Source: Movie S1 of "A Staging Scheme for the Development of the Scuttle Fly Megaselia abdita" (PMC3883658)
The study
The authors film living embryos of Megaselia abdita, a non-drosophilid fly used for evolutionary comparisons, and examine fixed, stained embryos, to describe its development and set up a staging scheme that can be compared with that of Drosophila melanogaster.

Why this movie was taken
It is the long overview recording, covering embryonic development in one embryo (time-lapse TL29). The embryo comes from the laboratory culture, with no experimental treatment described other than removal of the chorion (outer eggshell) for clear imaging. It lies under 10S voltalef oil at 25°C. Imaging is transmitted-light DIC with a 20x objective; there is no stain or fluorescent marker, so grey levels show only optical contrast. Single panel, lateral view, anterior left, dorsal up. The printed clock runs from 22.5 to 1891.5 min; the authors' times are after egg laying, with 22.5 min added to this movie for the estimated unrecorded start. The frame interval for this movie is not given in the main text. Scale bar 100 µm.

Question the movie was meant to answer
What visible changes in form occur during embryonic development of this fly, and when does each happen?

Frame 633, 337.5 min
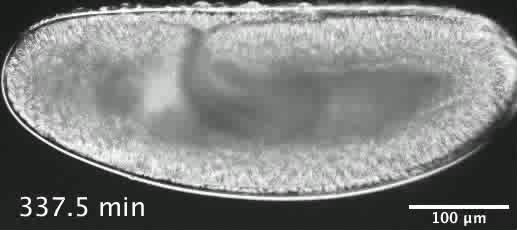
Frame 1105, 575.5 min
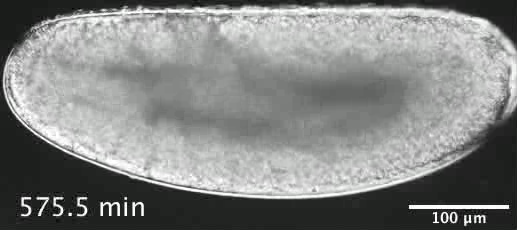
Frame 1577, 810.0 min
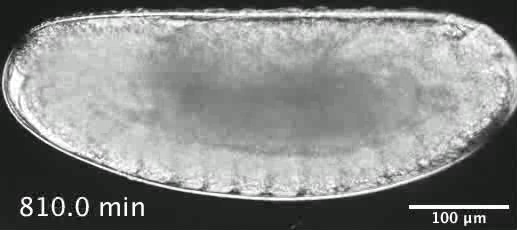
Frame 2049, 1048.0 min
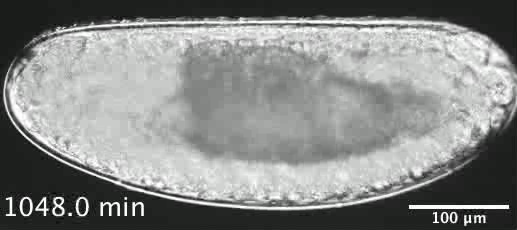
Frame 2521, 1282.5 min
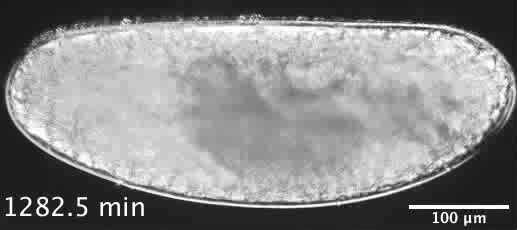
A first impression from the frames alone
Abrupt whole-embryo shift before the yolk becomes compact, a probable serosal rupture. The notes record a trunk jump of about 8 µm within 3.5 min from 897.5 min, followed by the head at 904.5-911.5 min. The sheets show pale tissue dipping dorsally into the yolk at 876.5 min and yolk filling that area at 929 min. Published Megaselia work describes abrupt serosal rupture starting near the posterior pole (PMC5851697). The order and speed fit, but no torn edge is resolved. Inference: the intact serosa holds the embryo under mechanical load that is released suddenly.

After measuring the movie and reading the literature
Fly embryo recoils as its outer membrane retracts
In one fly embryo, about 20 minutes after the outer membrane is marked as torn, the body, which had been slowly turning one way inside the shell, swings back by roughly 10-20 micrometres as the shrinking membrane edge passes the tail.

This is one event in one embryo, and nothing here tests its cause: no label, cut or serosa-less embryo is available, and the only other movie ends at gastrulation.

Before dorsal closure finishes, a Megaselia embryo sheds the serosa, a cell sheet that wraps it inside the eggshell. The first reader saw an abrupt body shift near 897 min and took it as the serosa rupturing. The shift is real: the ventral trunk slides 7.1 µm in 3.5 min and about 13 µm in 14 min, against a largest baseline step of about 2 µm, with shell and focus steady.

The shift is a reversal. Beforehand the tail crept ventrally and forward while the back moved toward the tail. In 13 of 13 patches around the tail, belly and posterior back, the direction flips, and no comparable flip occurs in frames 1556-2130. The head is disturbed some minutes later, although tracking there is poor and rests partly on the images.

Retracting edges are visible. A bulge appears on the posterior back as the reversal begins and travels forward; another edge rounds the head. The source paper's Figure 9 shows this in matching images: serosa snaps at 14:37 (877 min), edge on the posterior back at 15:00, near the front of the head at 15:07. So the jump follows the marked rupture by about 20 min and coincides with the edge clearing the tail. The rupture mark is the authors'; I could not see the tear myself.

Whether load is released is open. For it: the flow reverses as the edge passes. Against a simple version: about half of the earlier turning came before marked rupture, its speed-up is not pinned to rupture, the ventral trunk overshoots, and its forward creep resumes afterwards. An intact serosa under tension may contribute, as the first reader supposed, and the passing edge may simply drag tissue with it. Nerve-cord shortening or dorsal closure could supply the creep.

The nearest known result is in the flour beetle, where the withdrawing edge squeezes the abdomen, snaps over it, and does not squeeze when the serosa is missing (PMC4786423). Rupture and retraction in Megaselia are already described with labelled membranes in 15 embryos (PMC5851697). What remains new is a measured reversal of the body's motion in one fly embryo, a modest addition. The deciding test is whether zen-knockdown Megaselia embryos, which lack a serosa, show the reversal.

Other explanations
1. Jump = rupture itself (first reader), about 10%. For: abrupt, posterior first. Against: the authors' mark is 20 min earlier. I could not see the tear independently in my own contrast-stretched crops, and ventral serosa is hard to see in DIC (PMC6231767), so the mark is theirs alone.
2. Muscle twitch or peristalsis, about 3%. Against: one sustained reversal over 14 min, none like it in 1556-2130, with a travelling edge. First muscle contractions fall somewhere in stage 15.
3. Nerve-cord shortening or dorsal closure alone, about 2% for the jump. They may well explain the ventral creep, which continues after the jump.
4. Drift, refocus, splice: under 1%.

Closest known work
Nearest: PMC4786423, Tribolium (opened). The withdrawing edge squeezes the abdomen while clearing the posterior pole, with "tissue relaxation after snapping over the abdomen"; serosa-less zen1 RNAi embryos are not squeezed. Same: rapid clearance of the tail by a contracting edge. Different: beetle, rupture under the head, amnion and serosa withdraw together. Left as new: a measured reversal of body motion, in one Megaselia embryo.
PMC3883658 (opened): same movie; rupture and retraction timed, body motion not found.
PMC5851697, Megaselia (opened): posterior-ventral rupture and retraction, n = 15; argues against a purely mechanical trigger; body recoil not found in passages read. Its videos could not be viewed.
PMC9574642 (opened): review; serosa contracts in under 30 min, anterior yolk extension retracts with it.
PMC6231767 (opened): serosa spreading. PMC3828757 (opened): Tribolium withdrawal.

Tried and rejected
Drift, focus, brightness: rejected. Repeat in S2: impossible. Breakpoint test for speed-up at rupture: did not pin it there, so the earlier idea that most turning builds after rupture was dropped. Seeing the tear myself in stretched crops: failed. Exact elastic return: dropped, because the ventral trunk overshoots and patches are fixed. Dorso-posterior match at 1758 (NCC 0.34, at bound) and mid-dorsal matches (NCC down to 0.22): not used as magnitudes. Stationary bright peaks at x=158 and 438-442: not used as edges. Literature searches for body recoil in other flies found none, limited to titles and abstracts.

